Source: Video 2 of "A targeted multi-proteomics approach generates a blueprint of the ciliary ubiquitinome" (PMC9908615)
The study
The authors use proteomics in two mammalian cell lines to list ciliary proteins linked to ubiquitination, then follow up the caveolar protein CAV1 in human RPE1 cells, whose primary cilia have a membrane invagination (ciliary pocket) around their proximal part.

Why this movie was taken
It repeats live imaging done with another cilium marker (RAB8A), using a different one. RPE1 cells stably express wild-type CAV1-eGFP (green) and ARL13B-mCherry (red, ciliary membrane marker). Cells were serum-starved 24–48 h to induce cilia and imaged by spinning disk confocal (100× objective, 37 °C). Large top panel: merge; bottom left: red alone; bottom right: green alone. One frame every 10 s; printed clock (min:s) runs from 00:00 to 08:10. Scale bar 5 µm, in the merge.

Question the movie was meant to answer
Where is CAV1-eGFP relative to the cilium, and does its distribution there change or stay the same over several minutes?

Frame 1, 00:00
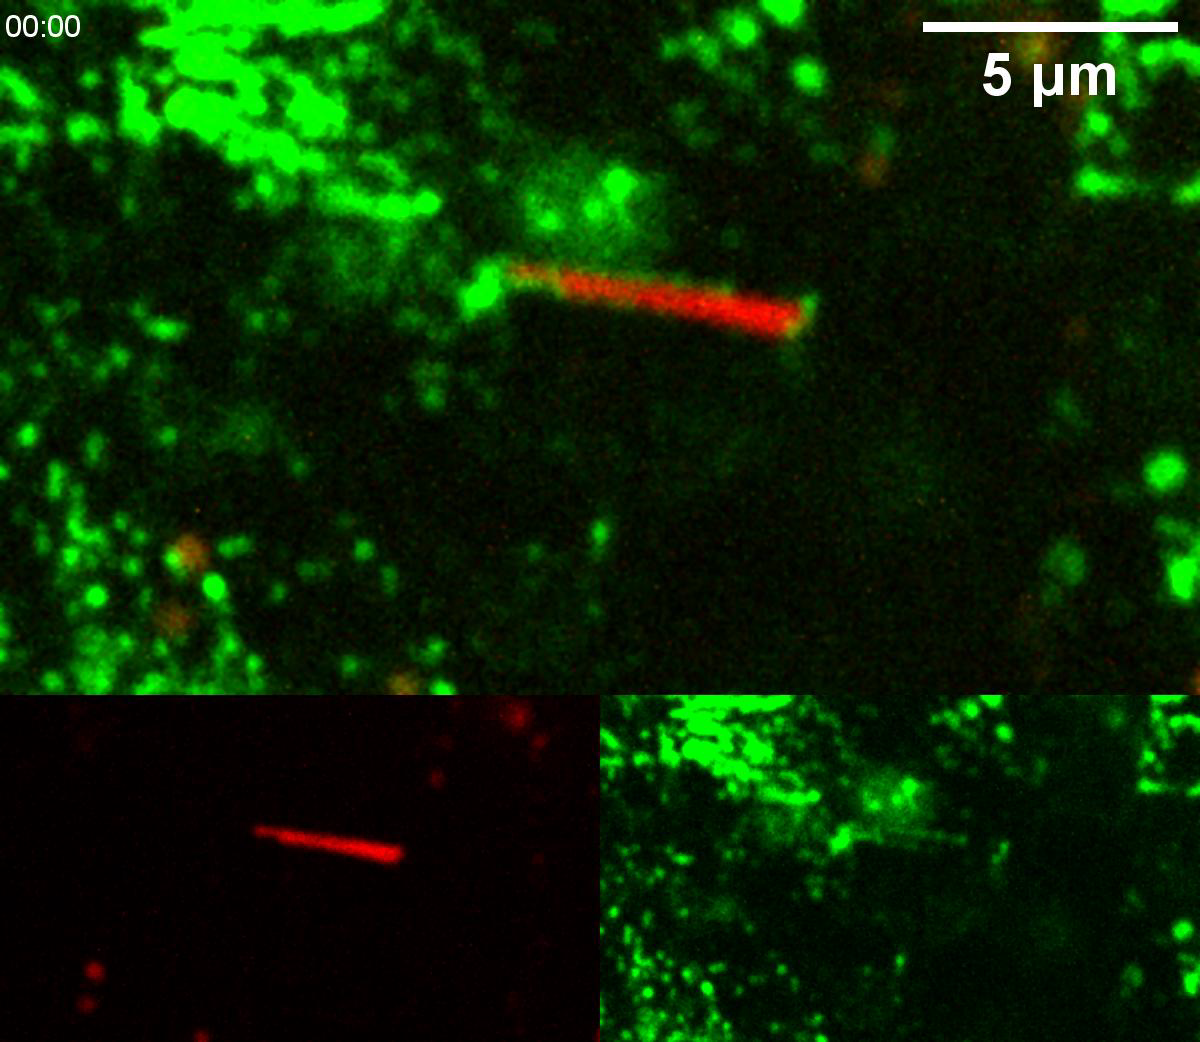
This RPE1 cell, starved of serum to leave the cell cycle, has built a primary cilium: a microtubule axoneme grown from the mother centriole and wrapped in a specialised signalling membrane. ARL13B, a lipid-anchored GTPase of that membrane, marks a straight shaft about 5.6 µm long, weak over its first 1 µm. In RPE1 cells the proximal cilium sits in a pocket of plasma membrane, a site of endocytosis and membrane exchange. CAV1 inserts into the inner leaflet of cholesterol-rich membrane and, with cavins, forms caveolae; it also travels on endosomes. The experiment asks whether CAV1 holds a stable place at the cilium or comes and goes over minutes.

At the start, CAV1 is concentrated in a compact cluster against the thinner, ARL13B-weak end of the shaft. I take this end as the base, probably correctly, but no centriole marker confirms it and an axoneme can also narrow toward its tip. Much fainter CAV1 continues from the cluster as a thin line or lines along the shaft's edges, with a short bar at the opposite end. This edging would fit pocket membrane sheathing the cilium, though at this resolution CAV1 in the ciliary membrane itself cannot be excluded. Most CAV1 lies elsewhere, in puncta and dense rows, probably surface caveolae, their clusters and endosomes. One frame cannot tell whether the basal cluster is anchored or passing through.

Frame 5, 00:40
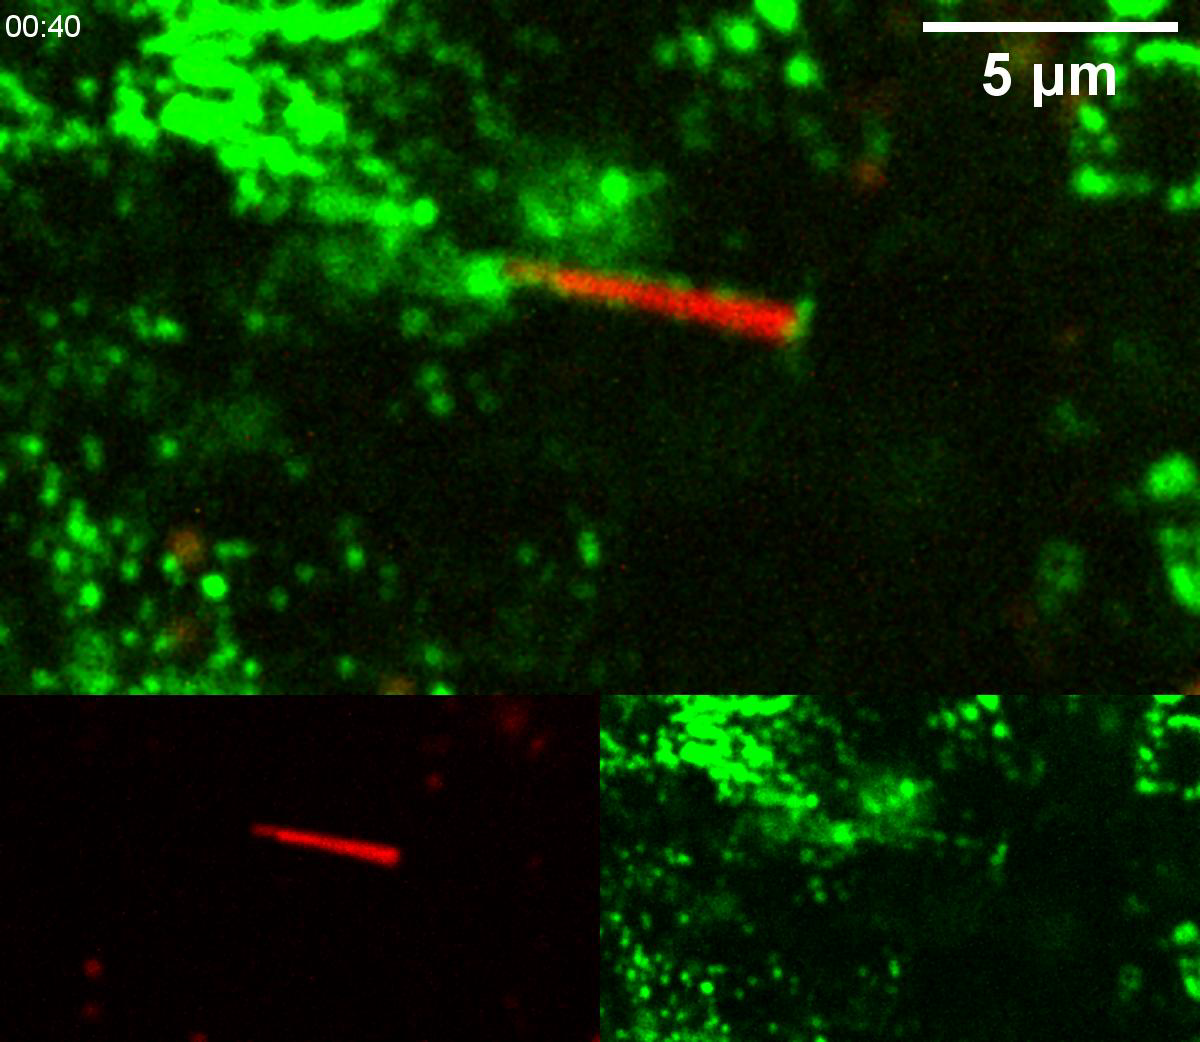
CAV1 holds its place at the ciliary base over these 40 s while the membrane carrying it rearranges slightly. The basal cluster stays against the thin end of the ARL13B shaft in every frame, but changes from a slanted, elongated patch to a rounder one by 00:30. Over the same period, faint CAV1 signal between it and the nearby CAV1-rich membranes becomes more continuous. Small vesicles or tubules shifting around the pocket could do this, but so could the base tilting or moving slightly in depth; no carrier is seen docking or leaving.

The spot at the opposite end also persists, and the faint edging remains at least in part, too weak to judge for change. The ARL13B shaft keeps its length and nearly its orientation. Many CAV1 puncta elsewhere keep their relative positions, as expected of surface caveolae, which are known from other work to be largely immobile. So far a lasting basal pool fits better than one passing through, although individual CAV1 molecules could still be exchanging within it.

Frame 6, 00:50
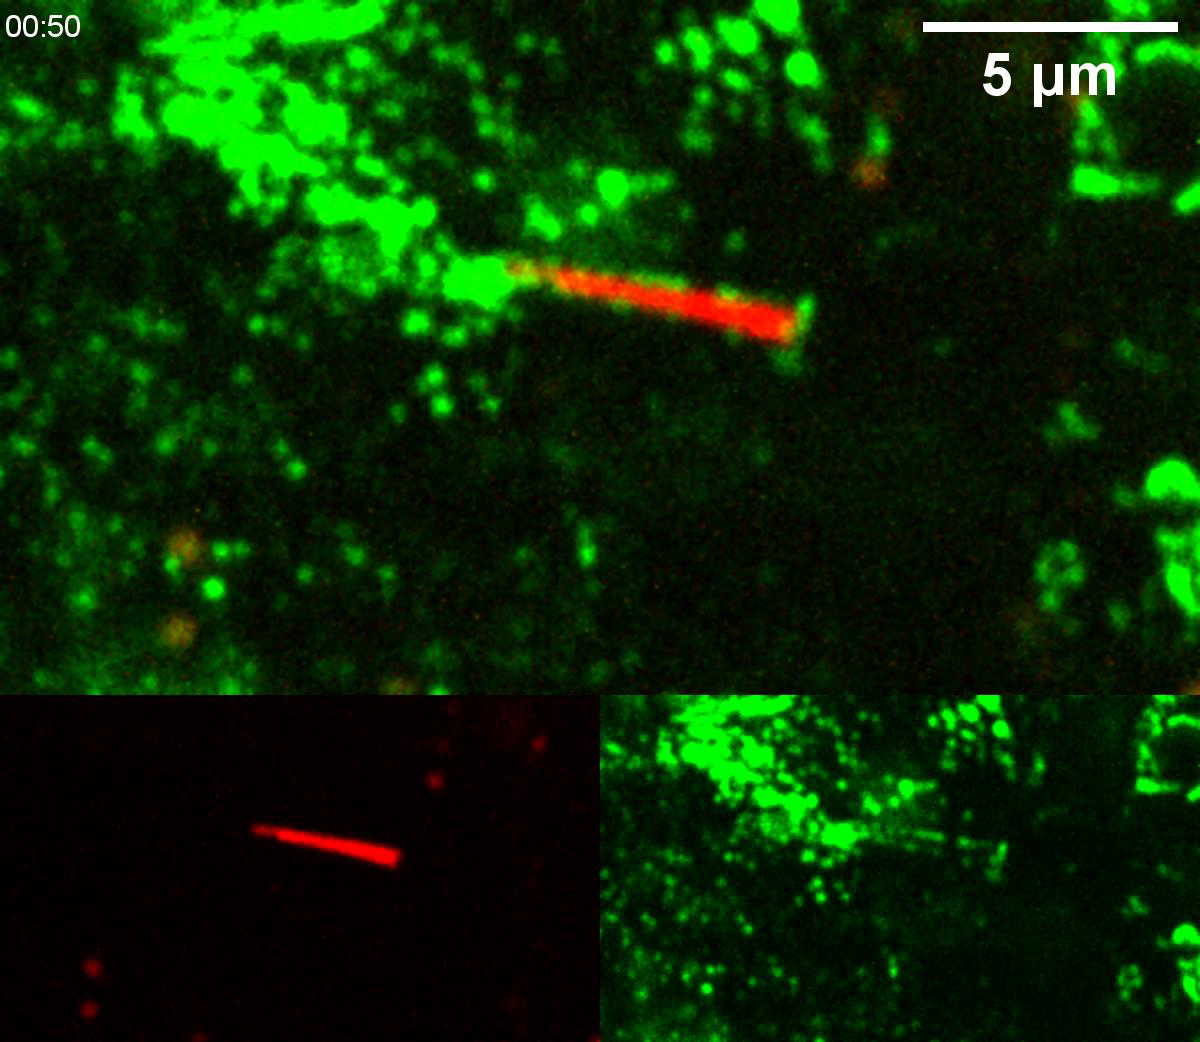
CAV1 stays at the ciliary base, and its apparent surge there is probably not recruitment. The basal cluster looks larger and brighter than 10 s ago, but the surrounding membranes change with it: haze beside the proximal shaft resolves into separate puncta, spots just below the base sharpen, and many puncta farther from the cilium dim or vanish while others come into view. Such a simultaneous change fits a small shift in focus better than mass vesicle delivery, although some local addition cannot be excluded. The more continuous CAV1 signal noted earlier between base and neighbouring membranes may therefore have been partly blur over closely packed, separate structures.

The sharper view shows CAV1 as thin, broken lines along the ARL13B shaft and as small patches flanking its far end. The edging is thus a persistent feature, compatible with surrounding pocket membrane or CAV1 in the ciliary membrane itself. The shaft keeps its length and orientation.

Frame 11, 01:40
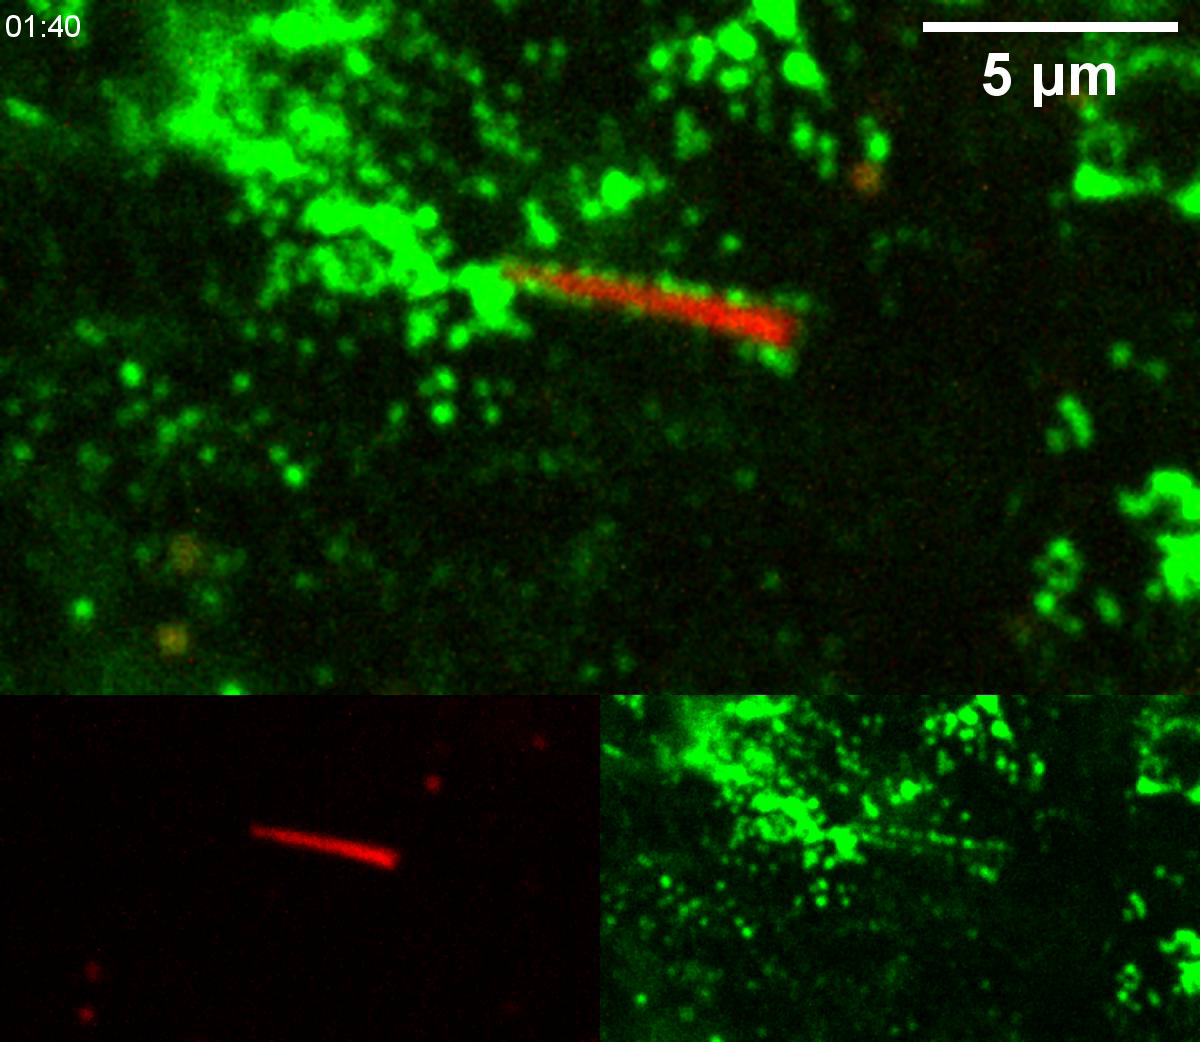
CAV1 keeps its position at the ciliary base while the membranes carrying it remodel slowly. Between 00:50 and 01:30 the basal cluster contracts from a patch elongated toward the neighbouring CAV1-rich membranes into a wedge extending to one side of the shaft's axis. This happens stepwise while most surroundings stay similarly sharp, so local membrane movement or a tilting base is more likely than focus alone. No carrier can be followed in or out.

Over the same 40 s the CAV1 beads along both edges of the shaft creep toward its far end by roughly 0.2–0.4 µm, while the ARL13B outline and the far-end CAV1 stay fixed. CAV1 therefore sits on membrane that can shift relative to the ARL13B shaft, which favours a separate sheath, although a slight roll of the cilium could move beads in and out of view.

At 01:40 the ARL13B shaft dims abruptly along its whole length, while distant CAV1 membranes blur and other puncta sharpen. The shaft is not shorter, so this is probably another focus shift rather than ARL13B loss. In this plane CAV1 appears as a row of beads along one edge of the shaft, reaching to about 1 µm from its far end, with patches flanking that end. Beads outside the ARL13B signal favour caveola-like patches in a deep pocket, though resolution still leaves ciliary-membrane CAV1 possible.

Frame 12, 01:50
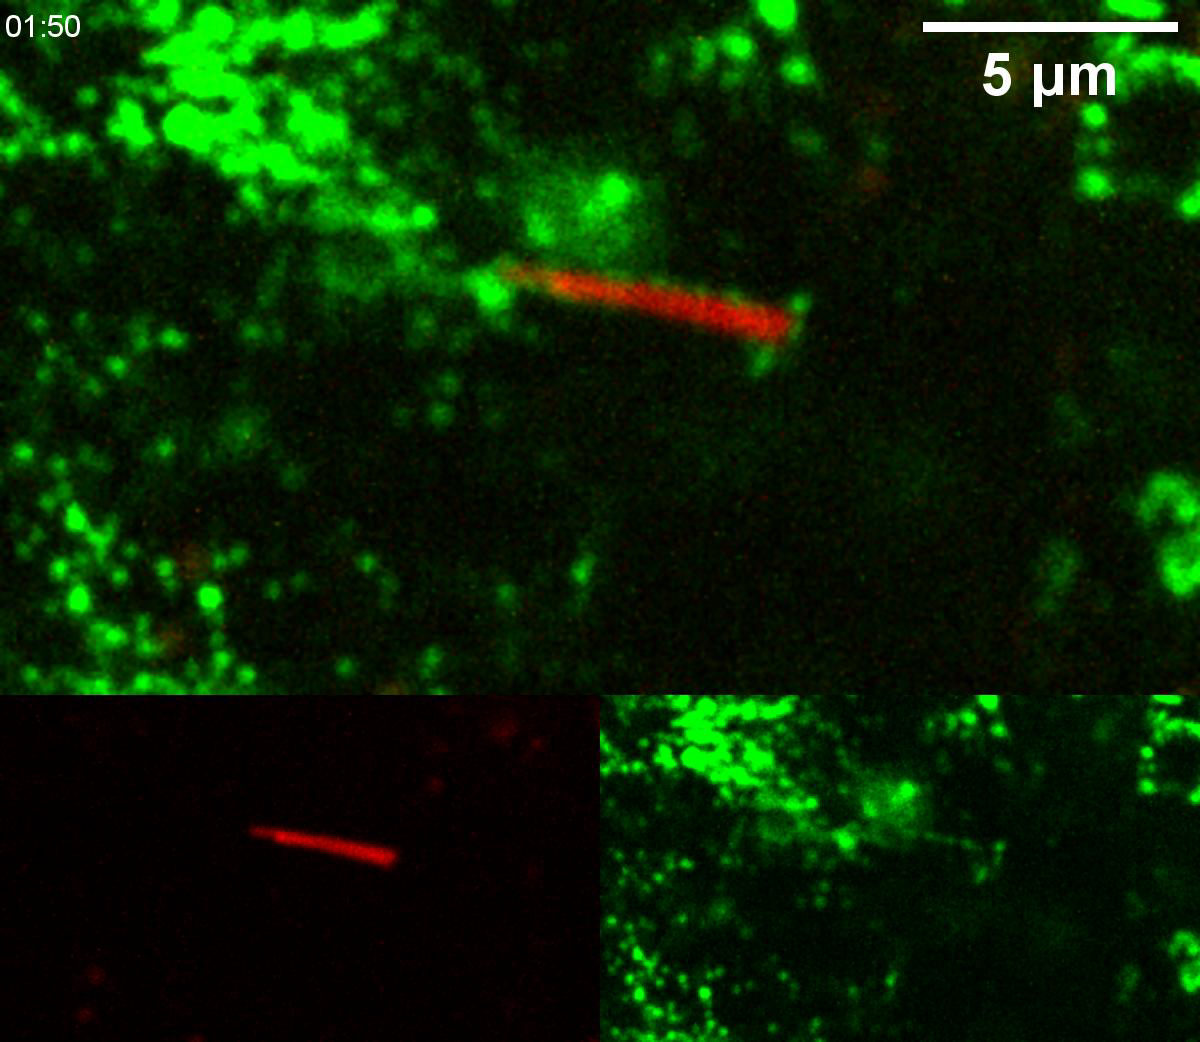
The cell has probably not moved its CAV1 in these 10 s; the imaging plane now cuts it at another height. Many puncta far from the cilium appear at once, dense rows beyond the base sharpen, and the looped CAV1-rich membranes next to the base fade to haze, too widespread a change for trafficking. The apparent shrinkage and dimming of the basal cluster is therefore not evidence that CAV1 left.

The shaft does help place structures in depth. A compact CAV1 core at the base and the small patches flanking the far end of the ARL13B shaft stay visible in both planes, so they lie close to the shaft's own level or span some depth. The looped membranes were sharp both when ARL13B was brightest and at 01:40, so they lie at the cilium's level and toward the side that the plane has just left; whether they are continuous with the base is unresolved. The newly sharp puncta and rows could be caveolae on a cell surface at this level. Along the shaft, the beads are now reduced to a faint, broken line, while ARL13B keeps its length and orientation.

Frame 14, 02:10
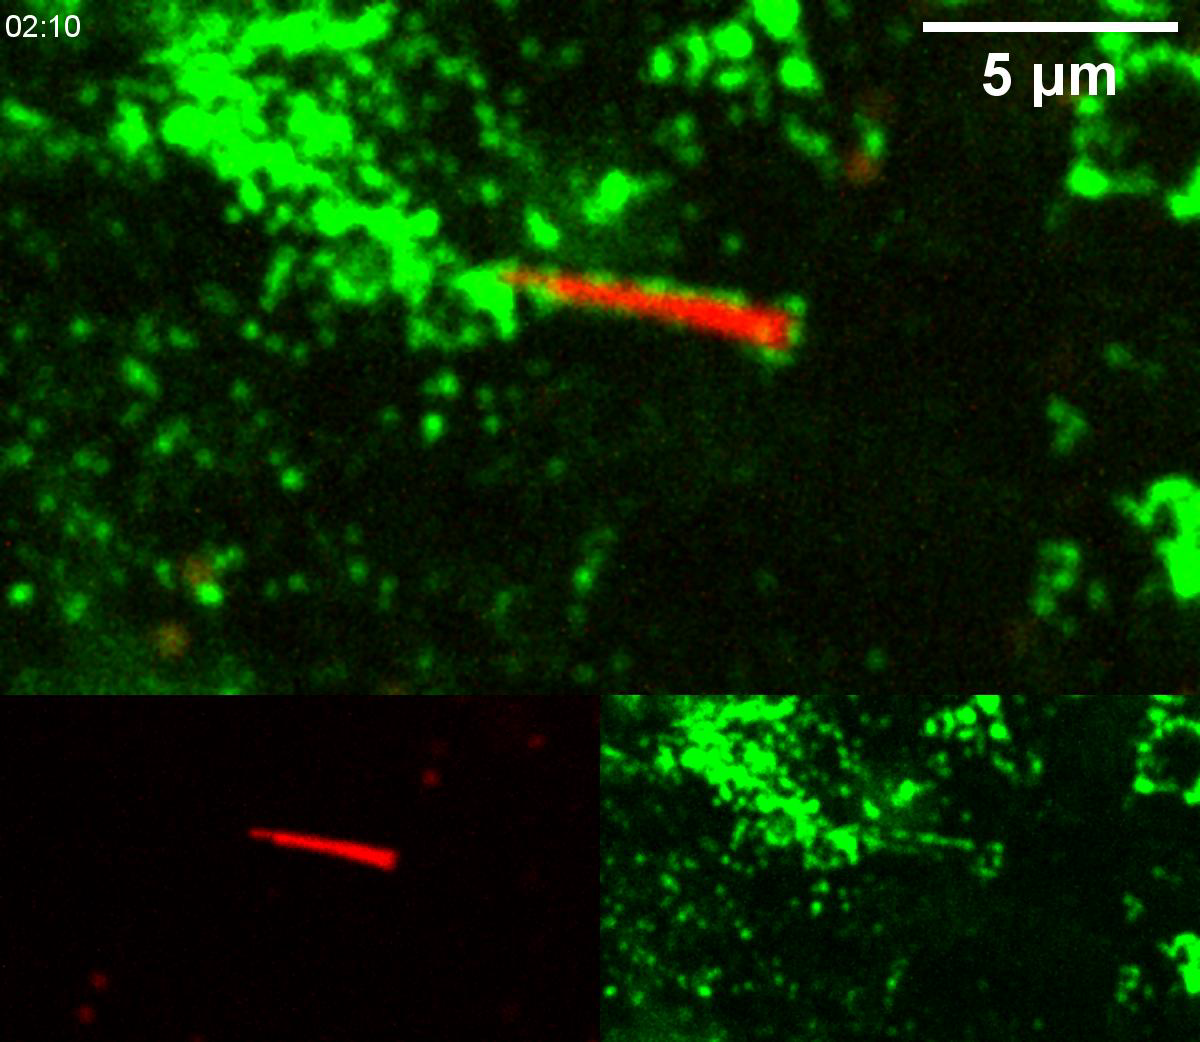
CAV1 at the ciliary base has persisted out of view and now returns as the imaging plane comes back to the cilium, but the membrane beside it has a new shape. The basal cluster is again a wedge, as before the focus change, and one ring near the dense rows reappears in its earlier place; ARL13B brightens along an unchanged shaft while many distant CAV1 puncta vanish. Such a simultaneous change argues against rapid recruitment and supports a lasting pool.

A loop now hanging from the base was not there at 01:40, when separate CAV1 puncta lay in that place. It is already traceable as a faint ring at 02:00 and sharp by 02:10. Either the puncta joined or were drawn into a tubule within about 20 s, or this plane cuts the same membrane slightly differently. The loops are sharp when ARL13B is brightest, so they lie near the cilium's own height. They abut the basal cluster and may be tubules or rows of caveolae connected to the pocket, but continuity is unresolved.

CAV1 now flanks parts of the shaft on both sides and surrounds its far end in small patches. An optical slice through a pocket sheath would look like this, though CAV1 in the ciliary membrane remains possible.

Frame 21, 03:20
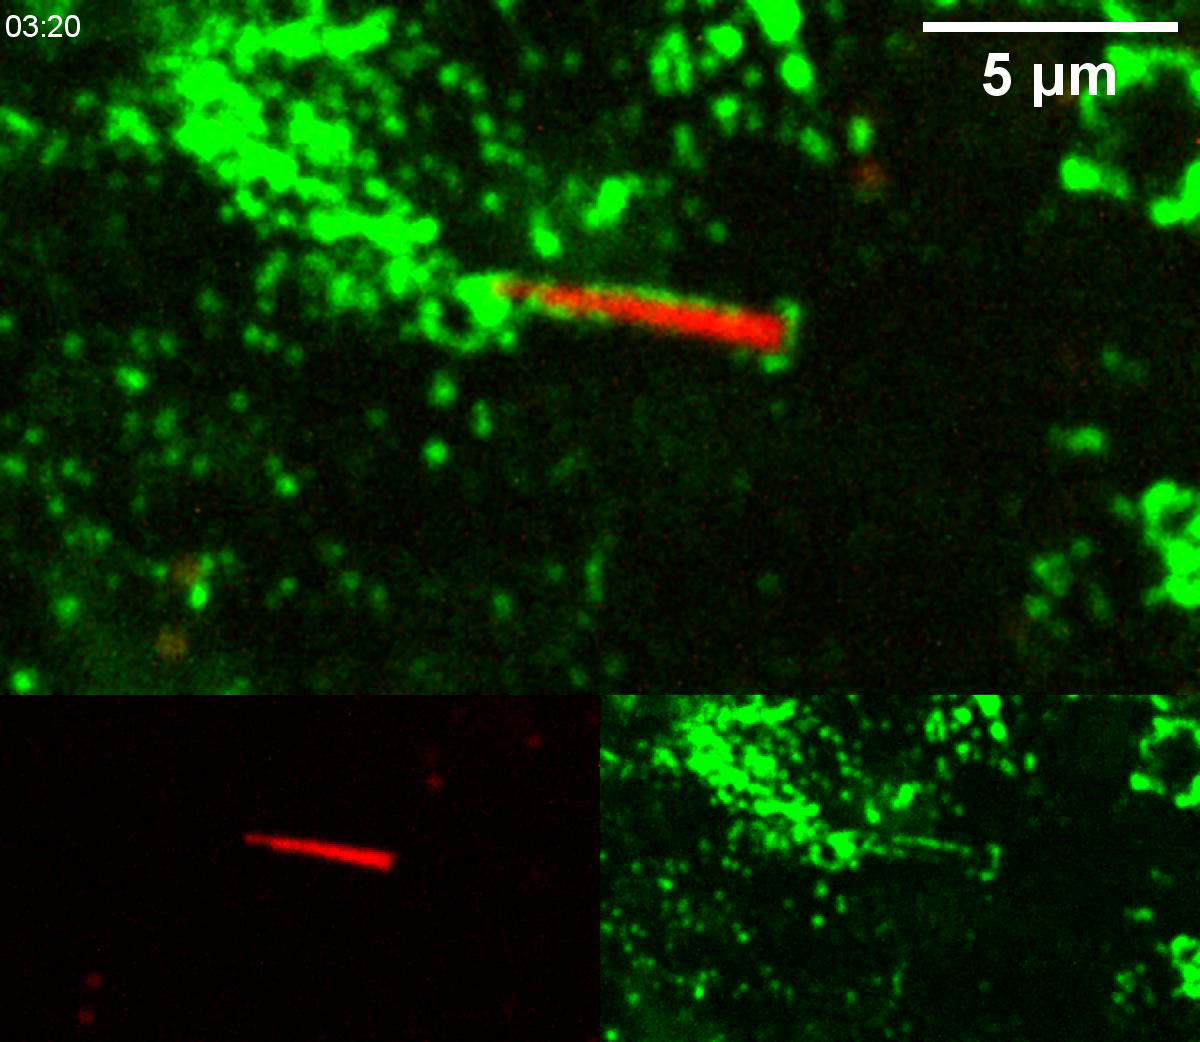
CAV1 keeps its pool at the ciliary base while the membranes joining it rework themselves over tens of seconds. The ARL13B shaft stays bright and its length steady, so focus explains less this time. The wide loop hanging from the base breaks up by 02:40, gives way to a small mesh by 03:00, and ends as a tighter ring against the basal cluster, while the adjoining loop dissolves into separate puncta. Tubules or rows of caveolae probably rearrange here, although a slight tilt could also change the outline. The bright cluster itself only rounds up.

One CAV1 punctum below the base creeps about 0.4 µm farther away in 70 s while its neighbours and the base move 0.1–0.2 µm. That is far slower than typical motor-driven transport, so membrane drift is likelier.

Along the shaft the brighter CAV1 line holds, ending about 1 µm short of the far end, while the fainter line on the opposite edge begins to strengthen from about 03:00. The patches at the far end now nearly join into a cap. This could be a sheath reaching the tip; in other work many RPE1 cilia are only partly emerged or wholly intracellular (PMC4972980). CAV1 in the ciliary membrane is still not excluded.

